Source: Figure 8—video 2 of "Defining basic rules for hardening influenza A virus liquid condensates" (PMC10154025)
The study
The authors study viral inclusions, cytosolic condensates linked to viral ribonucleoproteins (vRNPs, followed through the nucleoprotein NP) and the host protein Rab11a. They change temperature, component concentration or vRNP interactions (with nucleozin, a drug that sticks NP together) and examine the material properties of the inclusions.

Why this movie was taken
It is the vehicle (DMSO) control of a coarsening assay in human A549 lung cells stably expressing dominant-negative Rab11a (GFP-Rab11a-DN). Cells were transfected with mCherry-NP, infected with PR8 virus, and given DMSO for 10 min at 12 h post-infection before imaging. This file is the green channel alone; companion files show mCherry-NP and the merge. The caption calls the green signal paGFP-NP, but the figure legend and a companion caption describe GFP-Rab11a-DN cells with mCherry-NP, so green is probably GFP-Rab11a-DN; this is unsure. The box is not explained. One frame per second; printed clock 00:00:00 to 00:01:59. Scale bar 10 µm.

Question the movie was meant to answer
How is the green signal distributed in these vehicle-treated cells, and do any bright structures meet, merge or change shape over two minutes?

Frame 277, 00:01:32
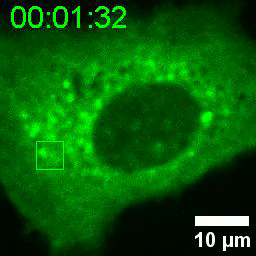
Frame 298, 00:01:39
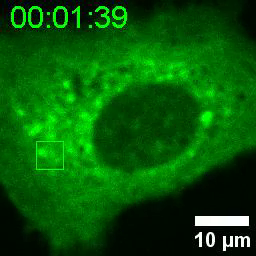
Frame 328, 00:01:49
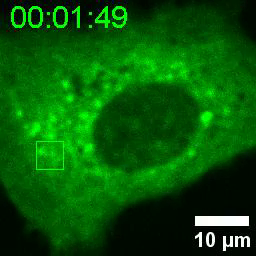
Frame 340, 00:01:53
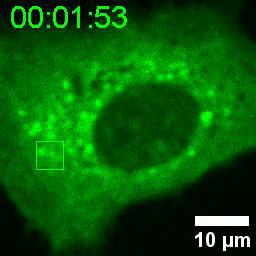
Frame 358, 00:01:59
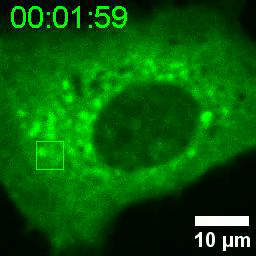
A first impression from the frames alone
A long-confined punctum stretches into a streak, steps outward, rounds up, then only partly returns. Seen: for about 90 s it stays within about 0.4 µm, elongating toward the cell edge from about 01:15. It then moves outward by about 1 µm in all (01:32-01:43), is drawn into a streak near 01:38, becomes compact, swings back, and ends about 0.6 µm outward of its 01:32 position. Neighbouring bodies do not share the shift, so the whole cell did not drift. Inference: confinement may be a loosely held or paused state that a motor can occasionally overcome, even for membrane marked by dominant-negative Rab11a. Stretch, step and rounding could be a tubule pulled out and gathered at its far end. A second carrier lined up ahead could look the same.

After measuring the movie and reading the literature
One confined spot makes a slow outward step
In one virus-infected cell, a single bright green spot jiggled almost in place for a minute and a half, then slid outward by about one micrometre in 12 seconds and came partly back; the slide is real, but it is one event and the movie cannot show what caused it.

What this movie cannot settle comes first: these cells have no labelled microtubules and no nocodazole, and there is no second vehicle-treated Rab11a-DN cell. The cause of the movement is therefore untested, and the finding is one step by one spot in one cell.

The step itself is real. The spot, in a channel that is probably GFP-Rab11a-DN (Figure 8D), stayed within 0.41 um of its mean position for 90 s. From 92 to 104 s it moved 0.98 um outward on a nearly straight path, twice its largest earlier 12-s displacement; it then swung back and ended 0.56 um out. Nucleus, cluster, cell edge and the NP channel did not share the shift. Of six compact bright puncta in the cell, only this one made such a step.

The shape story does not hold as written. The spot was long at 72-89 s and shortened during the step, with both edges moving together; there was no drawn-out streak at 01:38. The earlier lengthening roughly lay along the later path, but the spot had lengthened almost as much at 30-35 s without moving off, and three of five control puncta lengthened more without stepping. Stretching before the step is therefore not evidence for a pulled tubule. Two carriers could not be separated, though blur would hide close ones and the flux rise before the step leaves room for a faint arrival.

A motor is possible but not favoured strongly: the peak of about 0.2 um/s is slow against the usual 0.75-2.0 um/s for influenza cargo, even allowing for smoothing. Drag by actin or by the faint ridge beside the spot is open.

Elsewhere, such steps were seen in 7 of 14 bright tracks of one GFP-Rab11a-WT cell and 0 of 22 of one nucleozin-treated DN cell. One cell each, with different brightness and sampling, supports no claim about mutant or drug.

The source paper uses this movie to show dispersed NP and no inclusions. Figure 8 shows only the boxed patch, which excludes this spot, and the passages read do not discuss green puncta motion. NP is low at the spot, so nothing here contradicts the paper. The nearest report, PMC10695400, already describes confined Rab11a endosomes with occasional saltatory runs in infected cells. What is left is one slower example in a presumed dominant-negative setting: ordinary, and worth following only with many tracks and microtubule removal.

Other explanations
(1) Two unresolved carriers changing in brightness, about 0.15. Against: at 84-94 s a second Gaussian gave no useful improvement (dBIC -3.1 to +0.3); where it was favoured it fitted a neighbour or faint band 1.3-2 um away; flux did not halve. For: FWHM of 1.2-1.8 um would hide closer carriers, and aperture flux rose about 27 percent from 72-77 to 84-89 s, as an arriving faint carrier could give.
(2) Actin, surface ridge or local cytoplasm dragging the spot, about 0.15. For: slow speed; a faint green ridge runs up-left from the spot, clearer late. Against: edge and cluster regions stayed within about 0.13 um.
(3) Tubule pulled out and gathered at its far end, about 0.05. Against: the lengthening is no larger than fluctuations of this spot earlier or of non-stepping controls; the edges move together. For: the long axis roughly matches the later path.
(4) Stage drift, repeated frames or compression, below 0.03: controls static, same result in two encodes.

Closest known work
Nearest: PMC10695400 (opened): in infected cells most Rab11a endosomes showed confined random movement with occasional fast, processive, saltatory movements on and off labelled microtubules. Same: confinement broken by an occasional displacement. Differs: Rab11a not dominant negative, fast runs, tracks visible.
PMC6946661 (opened): GFP-Rab11A in A549 moves mainly on microtubules with stalled or tethered states; infection increases arrest. Differs: Rab11A not dominant negative.
PMC3120830 (opened): vRNP puncta pause and move both ways on microtubules, mostly 0.75-2.0 um/s. Differs: vRNP followed, faster.
PMC9845747 (opened): review of stop-and-go endosome motion, tug-of-war and kinesin-driven recycling tubules.
PMC10662051 (abstract only): dynein and kinesin on vesicles give runs, pauses and reversals.
Left as new: only that one punctum in one presumed Rab11a-DN cell did something similar, slowly. Eight searches found no paper tracking single Rab11a-DN puncta; the 2016 paper describing these cell lines was not found by search, so prior description is possible.

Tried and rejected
Drift: rejected. Free diffusion at the early-phase D: rejected, post hoc. Two separable carriers: not supported. Streak at 01:38: rejected. Stretch as a distinctive forerunner of the step: rejected, since it lengthened similarly at 30-35 s and 3 of 5 controls lengthened more without stepping. NP-rich inclusion: not supported. Gaussian-volume fall at 88-94 s as loss of material: not borne out by aperture flux. Automatic step counts in this cell (9 of 74; 3 of 37 bright, including this one): not used as repeats, because those displayed were weak texture, elongated or crowded. One other bright DMSO body, (32,133), also reached 0.98 um in 12 s, but it is the irregular cluster, persistence 0.43, fit at its size limit. Ridge as a green-only tubule: undecided. A check failed in its drift step on a library error and was redone as a check.

